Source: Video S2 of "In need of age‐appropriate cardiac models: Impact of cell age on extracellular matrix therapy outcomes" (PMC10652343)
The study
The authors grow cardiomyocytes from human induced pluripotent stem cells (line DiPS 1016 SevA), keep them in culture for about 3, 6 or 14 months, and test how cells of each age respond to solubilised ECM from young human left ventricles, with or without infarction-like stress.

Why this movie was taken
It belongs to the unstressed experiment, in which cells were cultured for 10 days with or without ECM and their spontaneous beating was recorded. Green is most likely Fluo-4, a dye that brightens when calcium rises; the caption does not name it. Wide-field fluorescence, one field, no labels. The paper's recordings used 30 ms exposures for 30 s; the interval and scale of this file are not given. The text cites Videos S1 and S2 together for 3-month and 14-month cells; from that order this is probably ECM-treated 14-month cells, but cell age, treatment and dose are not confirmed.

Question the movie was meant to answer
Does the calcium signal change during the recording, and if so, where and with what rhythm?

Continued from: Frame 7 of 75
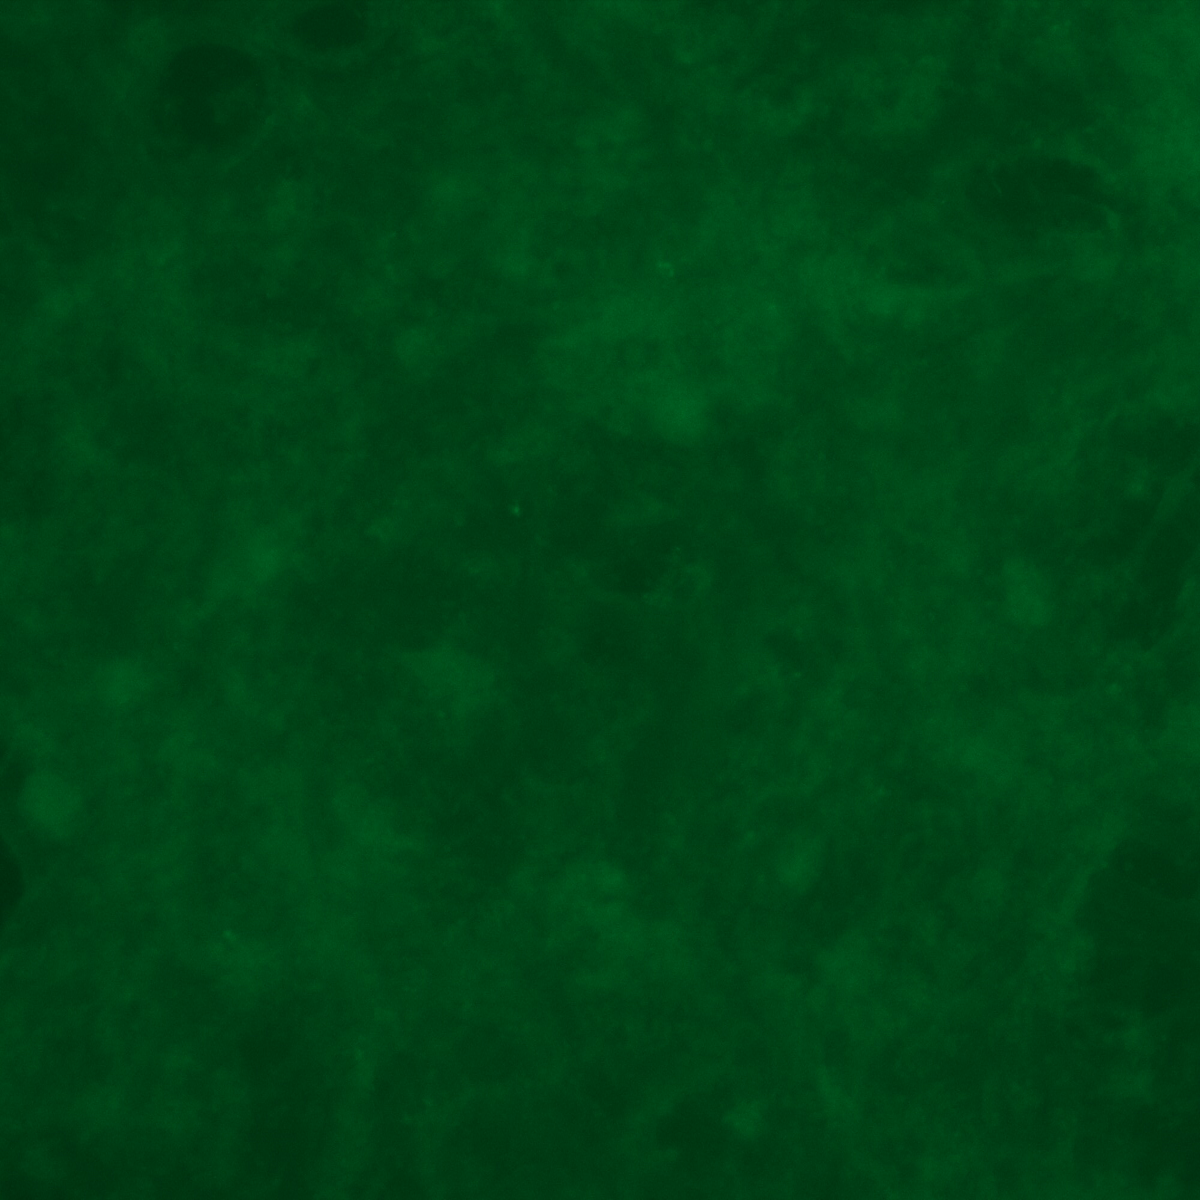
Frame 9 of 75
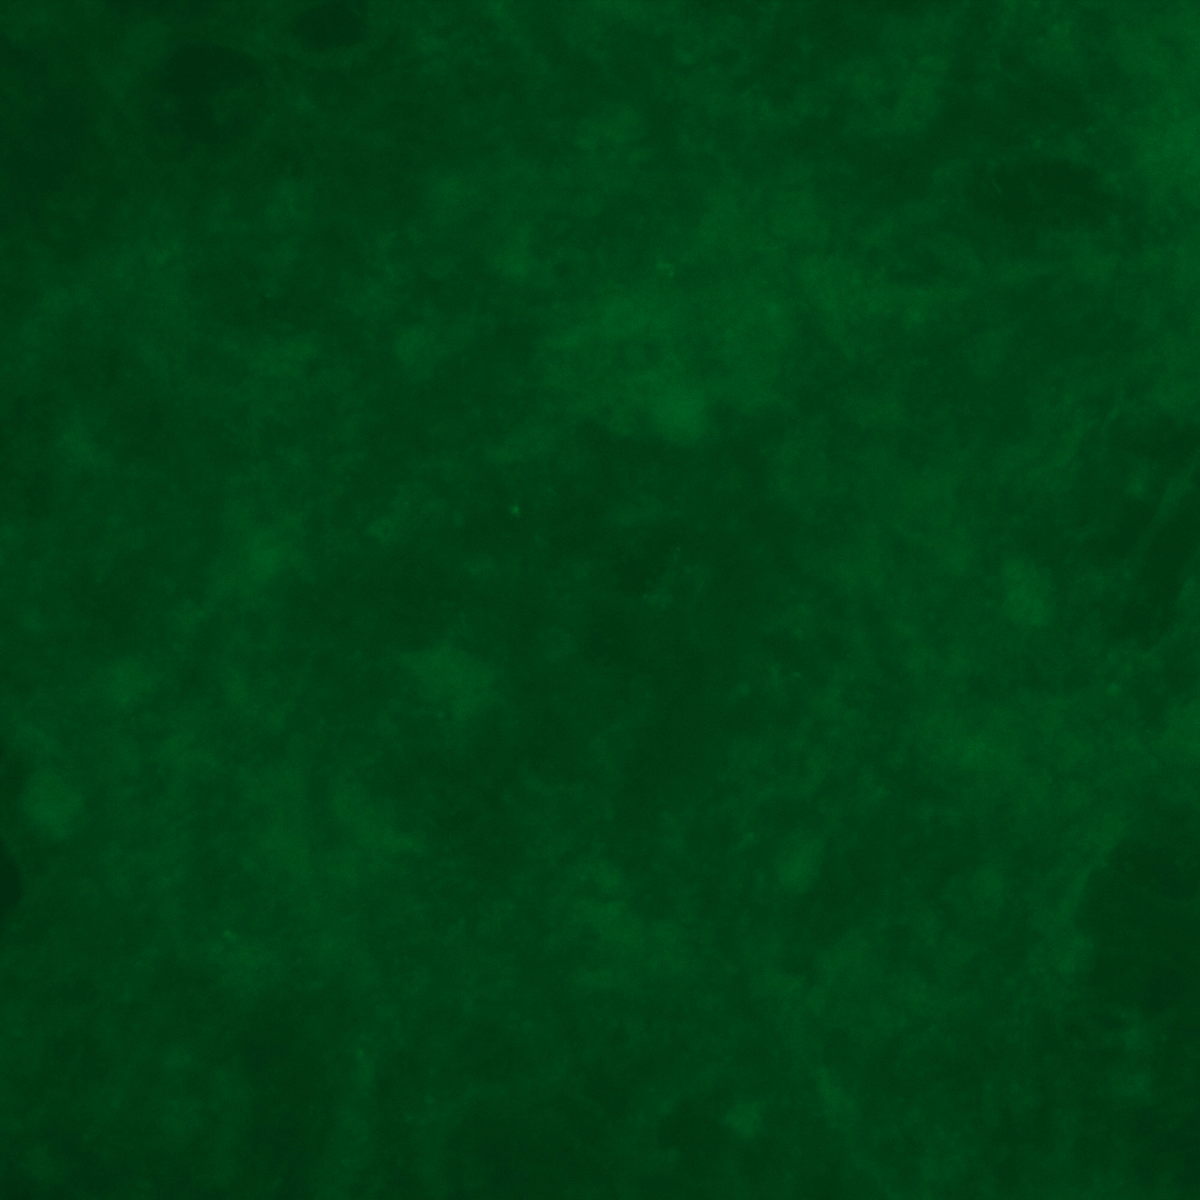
The sheet passes the peak of its second calcium transient at frame 8 and is recovering by frame 9. The dye signal climbs by a further 1% or so from frame 7 to frame 8, then falls by about 5% by frame 9, so frame 7 caught the sheet just before its sampled peak. The cells right of centre dim most and no wavefront retreats. In the first beat the highest sample was the first one, so the frames probably catch the two beats at slightly different phases. Both fit near-synchronous release followed by removal, probably by SERCA and the sodium-calcium exchanger.

The sheet contracts with a delay. Fine structures move further from frame 7 to frame 8 and are almost as displaced at frame 9, when about half of the calcium rise is already gone. In other stem-cell-derived cardiomyocytes imaged with Fluo-4, contraction likewise begins only after calcium has started to rise [PMC5754453]. The oval islands stay crisp through frame 8 and blur by frame 9 although the sheet has hardly relaxed, so the dimming of their neighbours explains this better than movement through focus. A third beat has not begun, so the four-frame interval remains untested.

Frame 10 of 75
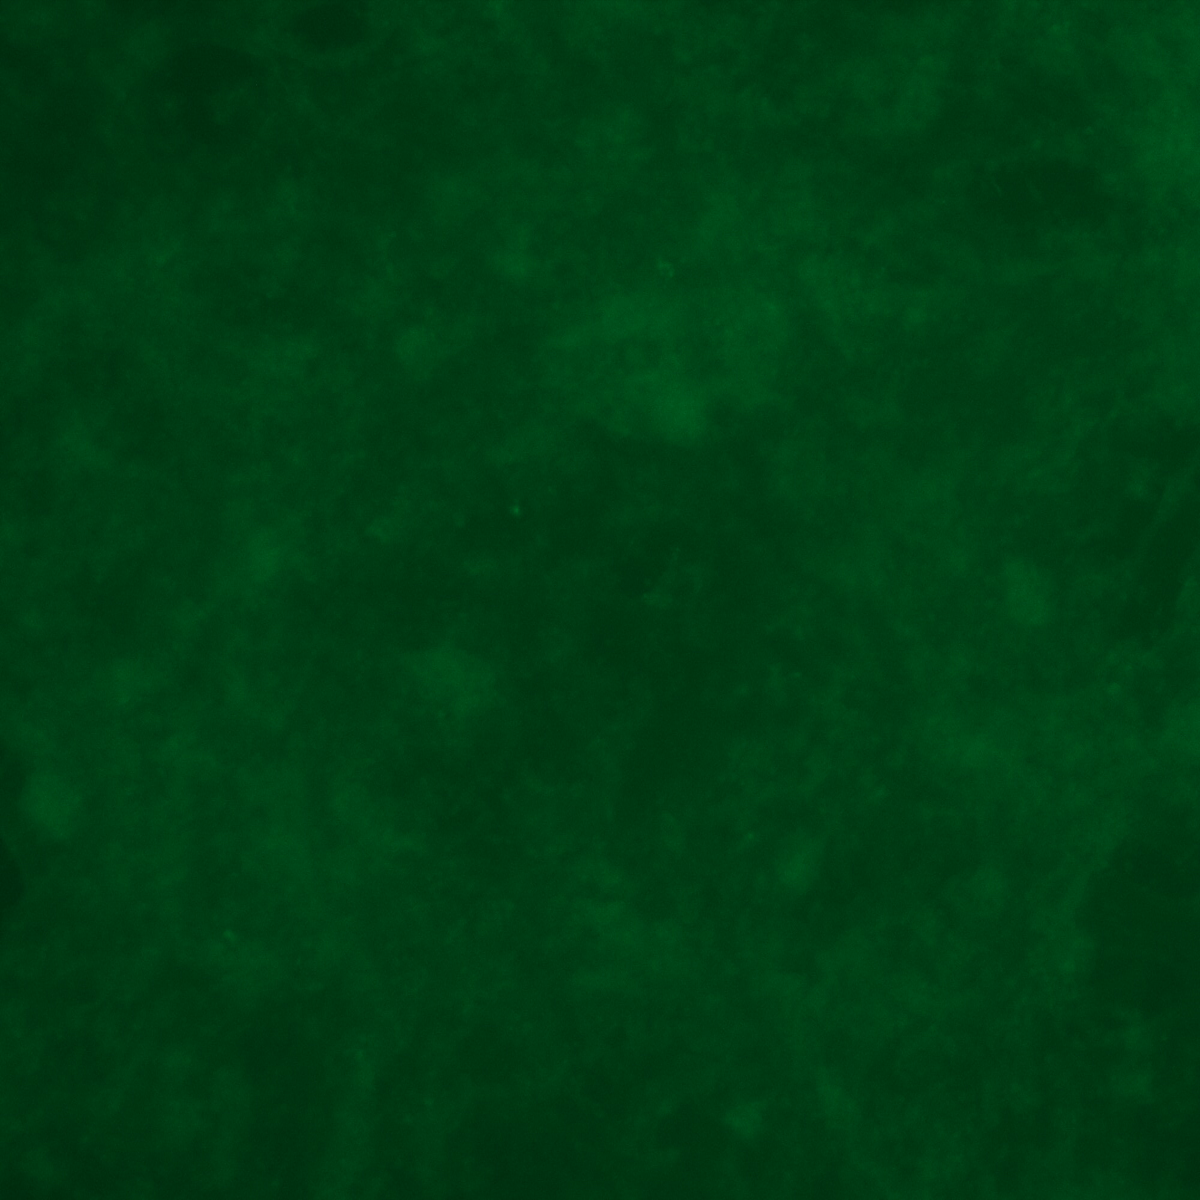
The sheet is still removing calcium after its second transient and is now close to its between-beat level. The dye signal falls by another 4% or so from frame 9 to frame 10, in every part of the field, and the fixed bright patches lose about as much as the cells around them. The step is somewhat smaller than the previous one, as expected if SERCA and the sodium-calcium exchanger slow as cytosolic calcium falls. No region re-brightens and no wave enters, so a third beat has not begun.

Most of the displacement seen at frames 8 and 9 disappears here, and the thin strands near the right edge soften, so the sheet has probably relaxed, about one frame later than the main calcium fall. Frame 10 comes three frames after the second rise, and frame 6 came three frames after the first, and both look like late recovery. That similarity fits a repeating cycle, and a regular four-frame rhythm would predict the next rise at about frame 11.

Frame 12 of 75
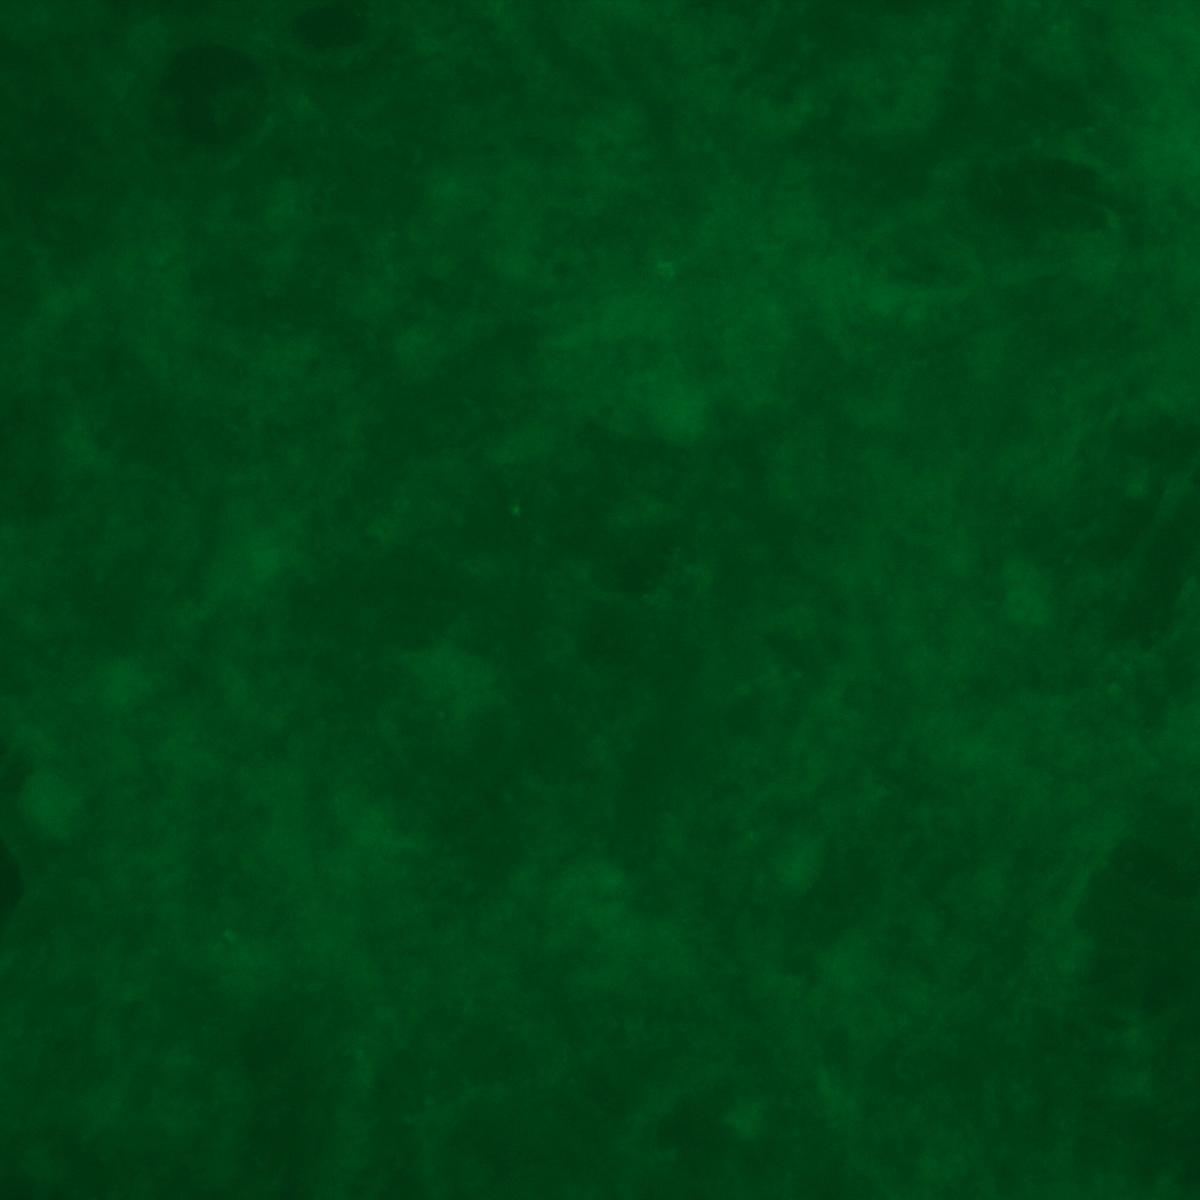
The sheet loses a little more calcium through frame 11, then starts a third transient at frame 12. The dye signal falls only about 1.5% to frame 11, the smallest step of the recovery, and then rises by about 11% across the whole field within one interval. No wavefront appears, so the cells again probably release sarcoplasmic reticulum calcium almost together. The same oval islands near the upper edge gain about half as much as the cells around them and regain crisp outlines. A smaller dark spot near the centre also stands out, probably for the same reason: its neighbours brighten more than it does. Fine structures begin to shift sideways again, so contraction is starting.

The four-frame rhythm I proposed predicted a rise at frame 11, one frame too early. The sampled rises are now four and then five frames apart. A steady beat of about 4.5 frames would produce this alternation through coarse sampling alone, as would a slightly longer pause before the third beat. Irregular pacing is therefore not shown, and frame 12 may not be the peak.

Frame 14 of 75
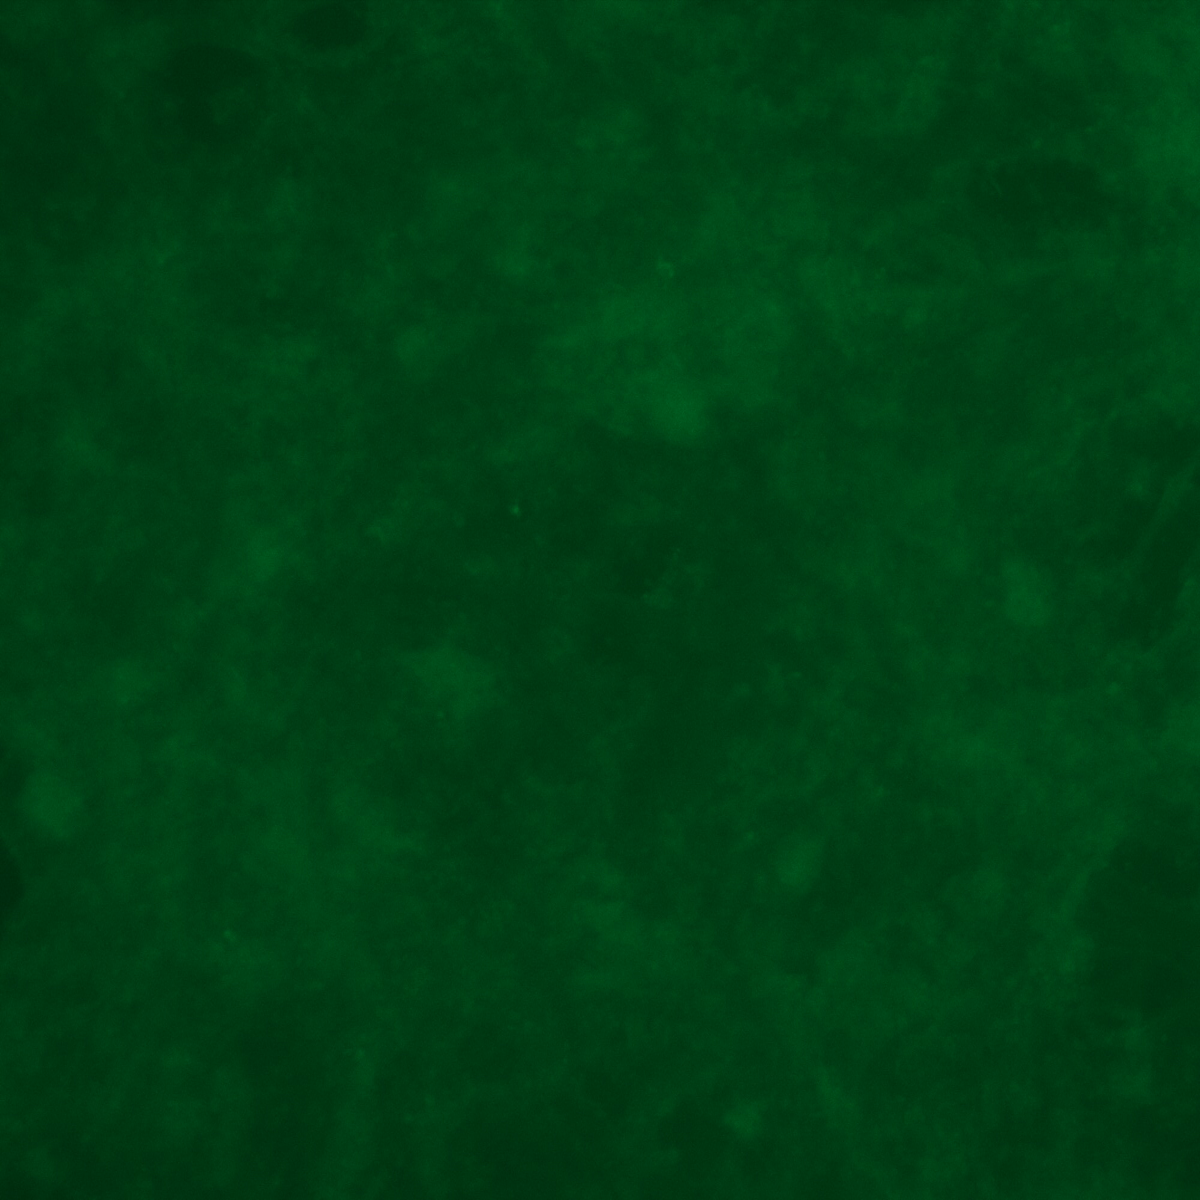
The sheet is clearing calcium after its third transient, on much the same course as after the first. The dye signal slips by less than 1% from frame 12 to frame 13, then falls by about 5% by frame 14, so frame 12 was at or near the sampled peak. Cells right of centre and toward the lower left dim most, while the fixed bright patches lose slightly less in proportion. No wavefront retreats, so recovery is again roughly synchronous at this sampling, probably through SERCA and the sodium-calcium exchanger.

The sheet goes on contracting after the signal has stopped rising: fine structures are displaced most at frame 13 and are still well displaced at frame 14, when about half of the rise is gone. In cardiomyocytes generally, force outlasts the calcium peak because troponin and crossbridges take time to release. The oval islands and the small central dark spot soften by frame 14, mostly because the cells around them have dimmed.

No fourth beat has begun. A steady rhythm of about 4.5 frames predicts the next rise at frame 16 or 17.

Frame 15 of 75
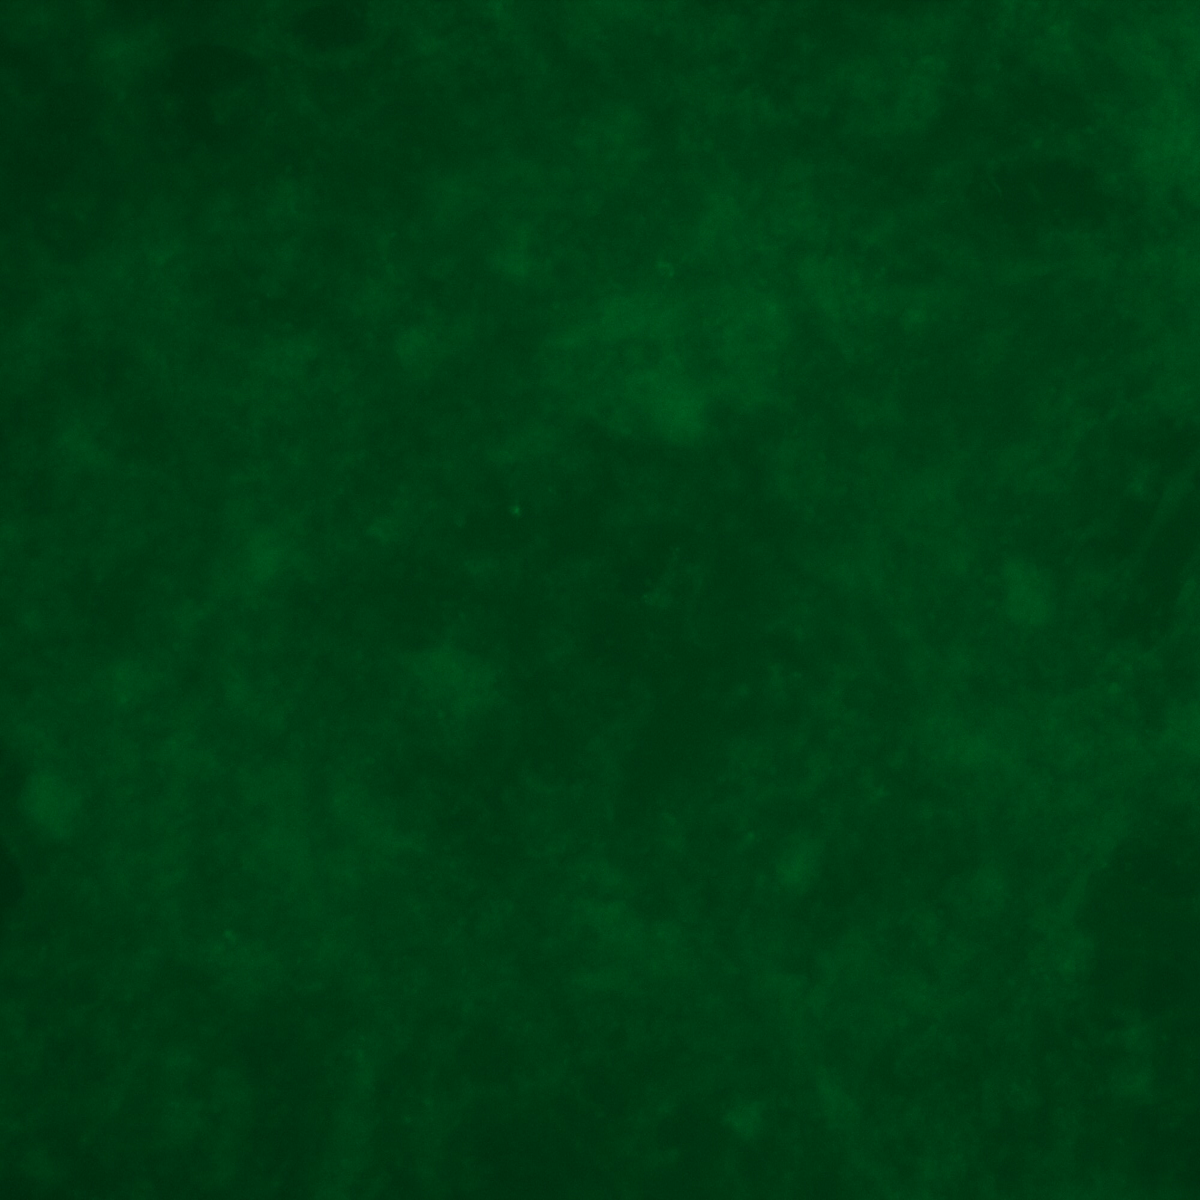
The sheet is finishing its third recovery, with calcium still draining from the cells that fired. The dye signal falls by about 4% from frame 14 to frame 15, across the whole field, and the fixed bright patches now lose about as much as the cells around them. The dark islands lose least, as they also gained least. This is two thirds of the previous step, so late, slowing removal, probably by SERCA and the sodium-calcium exchanger, explains it well. Fine structures return almost to their resting positions and the strands near the right edge soften again, as they did at frame 10, so the sheet has probably also relaxed.

All three transients have now reached a similar low state three frames after their rise, so the cells' recovery time looks repeatable at this sampling. No region re-brightens and no wave enters, leaving the prediction of a rise at frame 16 or 17 untested.

